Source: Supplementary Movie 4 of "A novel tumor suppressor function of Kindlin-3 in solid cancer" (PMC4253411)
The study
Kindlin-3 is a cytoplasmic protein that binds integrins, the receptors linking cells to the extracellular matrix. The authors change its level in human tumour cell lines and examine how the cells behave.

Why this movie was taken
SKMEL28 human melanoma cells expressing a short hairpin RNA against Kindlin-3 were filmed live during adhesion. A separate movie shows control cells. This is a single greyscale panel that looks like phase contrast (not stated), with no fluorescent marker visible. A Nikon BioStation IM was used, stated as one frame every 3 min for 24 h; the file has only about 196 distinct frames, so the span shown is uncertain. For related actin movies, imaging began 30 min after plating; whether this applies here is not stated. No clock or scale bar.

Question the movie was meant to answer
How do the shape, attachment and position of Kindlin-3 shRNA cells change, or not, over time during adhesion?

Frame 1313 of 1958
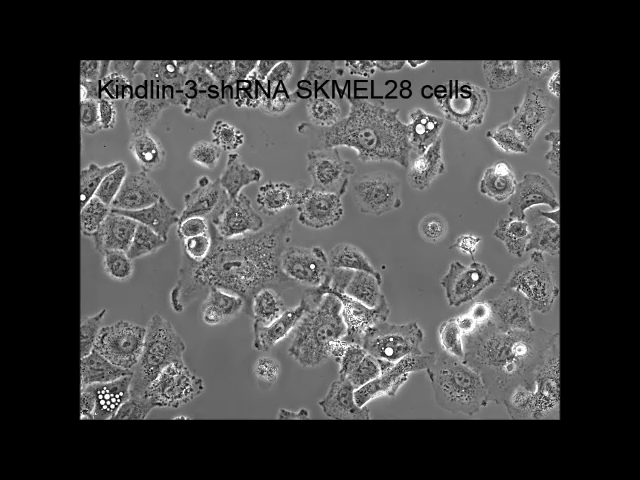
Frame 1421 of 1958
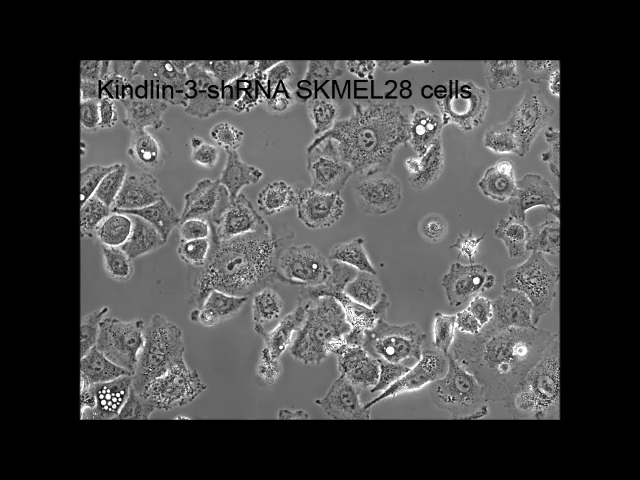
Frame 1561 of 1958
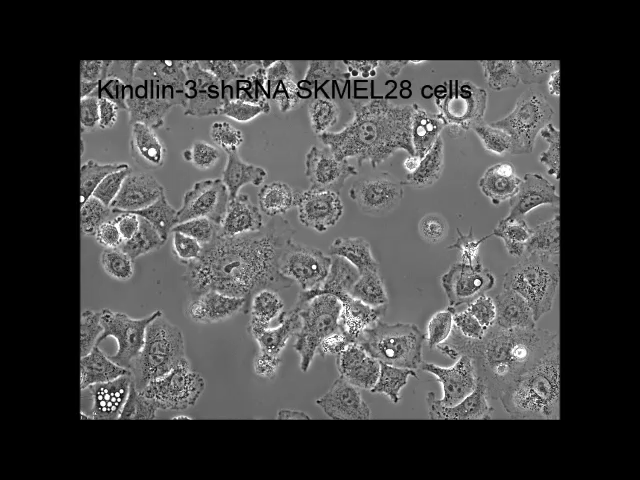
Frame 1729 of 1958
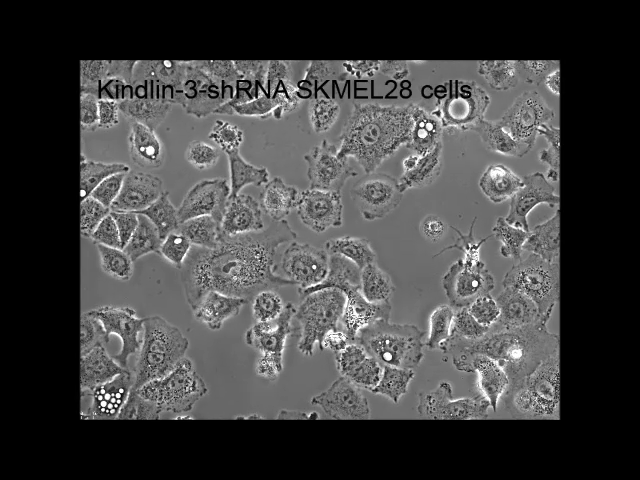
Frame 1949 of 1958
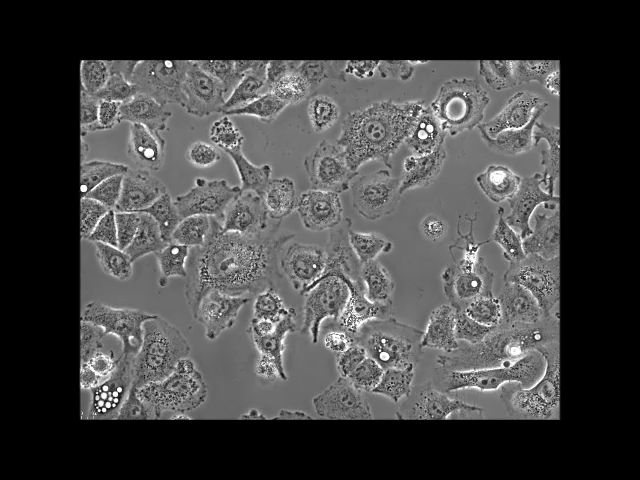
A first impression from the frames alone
The spiky body is hauled onto a healthy neighbour and held there without being taken in. Seen: one thread joins body and neighbour at about 1281-1421, several strands follow by 1503-1559, and by 1615 the body is a bright column pressed on the neighbour's upper edge, which carries dark folds. It remains there to the end, with no visible engulfment. The neighbour also changes from angular to a rounder outline. Inference: the strands may carry tension, made either by the body or by the neighbour. Slow or stalled clearance of a dying cell by a melanoma cell is one reading; a poorly anchored living cell using a neighbour as its substrate is another.

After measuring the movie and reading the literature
A shrunken cell tethers itself to its neighbour
In one case in one film, a shrunken, possibly dying melanoma cell put out long thin arms, some of which touched a healthy neighbour; its body then shifted onto the neighbour's edge and stayed there until the film ended without being visibly swallowed.

What cannot be tested comes first. This is 1 event in 1 film, without force, death, cytoskeletal or uptake markers; 0 of 4 other bright bodies inspected grew arms, and the control becomes confluent, so no link to Kindlin-3 can be claimed.

What is seen. A small bright cell settles on bare substrate at distinct image d28 (frame 281), blebs until about d75 and then lies still. From about d115 it sprouts dark spikes. At d124 a nub points down, at d125 a faint thread reaches the inclusion-bearing neighbour, a second appears at d142 and several by d154. The body then shifts down: 6.7 px between d142 and d166 by ramp fit, 9.4 px by d190, against at most 1.1 px in windows of 24 images starting at d76-95. An isolated inert body close by moves no more than 1.5 px vertically in any such window, so drift is not the cause. By d160 the body is a bright column on the neighbour's edge and stays there to d195 without visible uptake.

Who pulls. The first thread begins as a nub on the small cell, and similar arms radiate away from the neighbour, so the arms belong mostly to the small cell. The force is not shown. The neighbour's inclusion crept toward the body until d131 and then retreated 7.6 px, before the main body movement. That would fit a pull by the neighbour, but it mostly returns to its earlier level. An armless body was also shifted slightly when a neighbour crawled onto it, and an arm that touched another cell did not draw the body there. Attachment followed by displacement is confirmed; "hauled", in the sense of tension along the strands, is inference.

Is it dying? Shrinkage, blebbing and quiet suggest apoptosis. Long growth, branching and bending of arms suggest a working cytoskeleton, so a stressed living or recovering cell remains possible.

Literature. The source paper and supplement speak only of adhesion, migration and filopodia; Figures 4 and 6 do not show this movie. The nearest paper opened shows apoptotic PC12 cells extending short protrusions into nanotubes that touch viable neighbours. Persistent nanotubes from stressed cells and thin processes after blebbing are also known. What is left is displacement of the whole body and lasting contact, seen once.

Verdict: observation confirmed, interpretation partly supported, a new case of a known kind. The deciding test is laser cutting of a thread in two-colour cells with annexin V and tubulin markers.

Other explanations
1. Living or recovering (anastasis) weakly adherent cell spreading late with a neighbour as substrate: about 0.28. For: arms grow, branch, bend for about 70 images. Against: body never flattens, stays bright and granular.
2. Neighbour-driven capture or stalled engulfment: about 0.12. For: dark folds, rounding, inclusion turning back, and an armless body moved by its neighbour. Against: first thread arises on the body; no cup or uptake seen by d195.
3. Body elongates or is pushed by its growing upper arms rather than pulled: about 0.07. For: upper arms lengthen as it moves. Against: body top also moves down about 10 px.
4. Drift or flow: below 0.03.
5. Retraction fibres: unlikely for lower threads, which precede the movement and lie in its direction; possible for part of the upper arms.
6. Fungal or crystal outgrowth: unlikely since arms bend and swing; untested.

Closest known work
Nearest: PMC5485076 (opened): apoptotic UV-treated PC12 cells form nanotubes from a short protrusion that elongates and contacts a viable neighbour within about 2 min; membrane handed over was not engulfed for over an hour. Same: start as a short protrusion on the dying cell, contact with a living neighbour. Left as new: displacement of the whole body after attachment and stable contact, in one melanoma pair, spontaneously; not described in the passages read.
PMC4572865 (opened): stressed PC12 cells make persistent microtubule-containing nanotubes to healthy cells (17 of 20 persist over 90 min). No displacement in passages read.
PMC4490561 (opened): apoptotic monocytes extend thin processes as blebbing ceases; beaded and rapid, not found in the neuronal and epithelial lines tested.
PMC5713361 (opened): review; irregular apoptotic cells often show membrane protrusions or microtubule spikes.
PMC12528690 (opened): footprint of death stays within the original cell boundary, so different.
PMC10453162 (opened): all twelve melanoma lines engulf; no uptake seen here.
PMC11799124 (opened) and PMC6170572 (opened): anastasis, relevant to rival 1; no matching arms in passages returned.

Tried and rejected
Automatic neighbour-edge measurement latched onto the halo or window boundary (constant 250) and was discarded. Left and right arm tips failed once they touched other cells. The threshold centroid before d75 was noisy. Whole-field phase correlation accumulates real cell motion, so the inert body served as drift control. The second inert body is a drift control only to about d135. No time scale assigned: 196 images at 3 min is 9.8 h, but the paper says 24 h. Searches gave no title or opening describing body hauling.

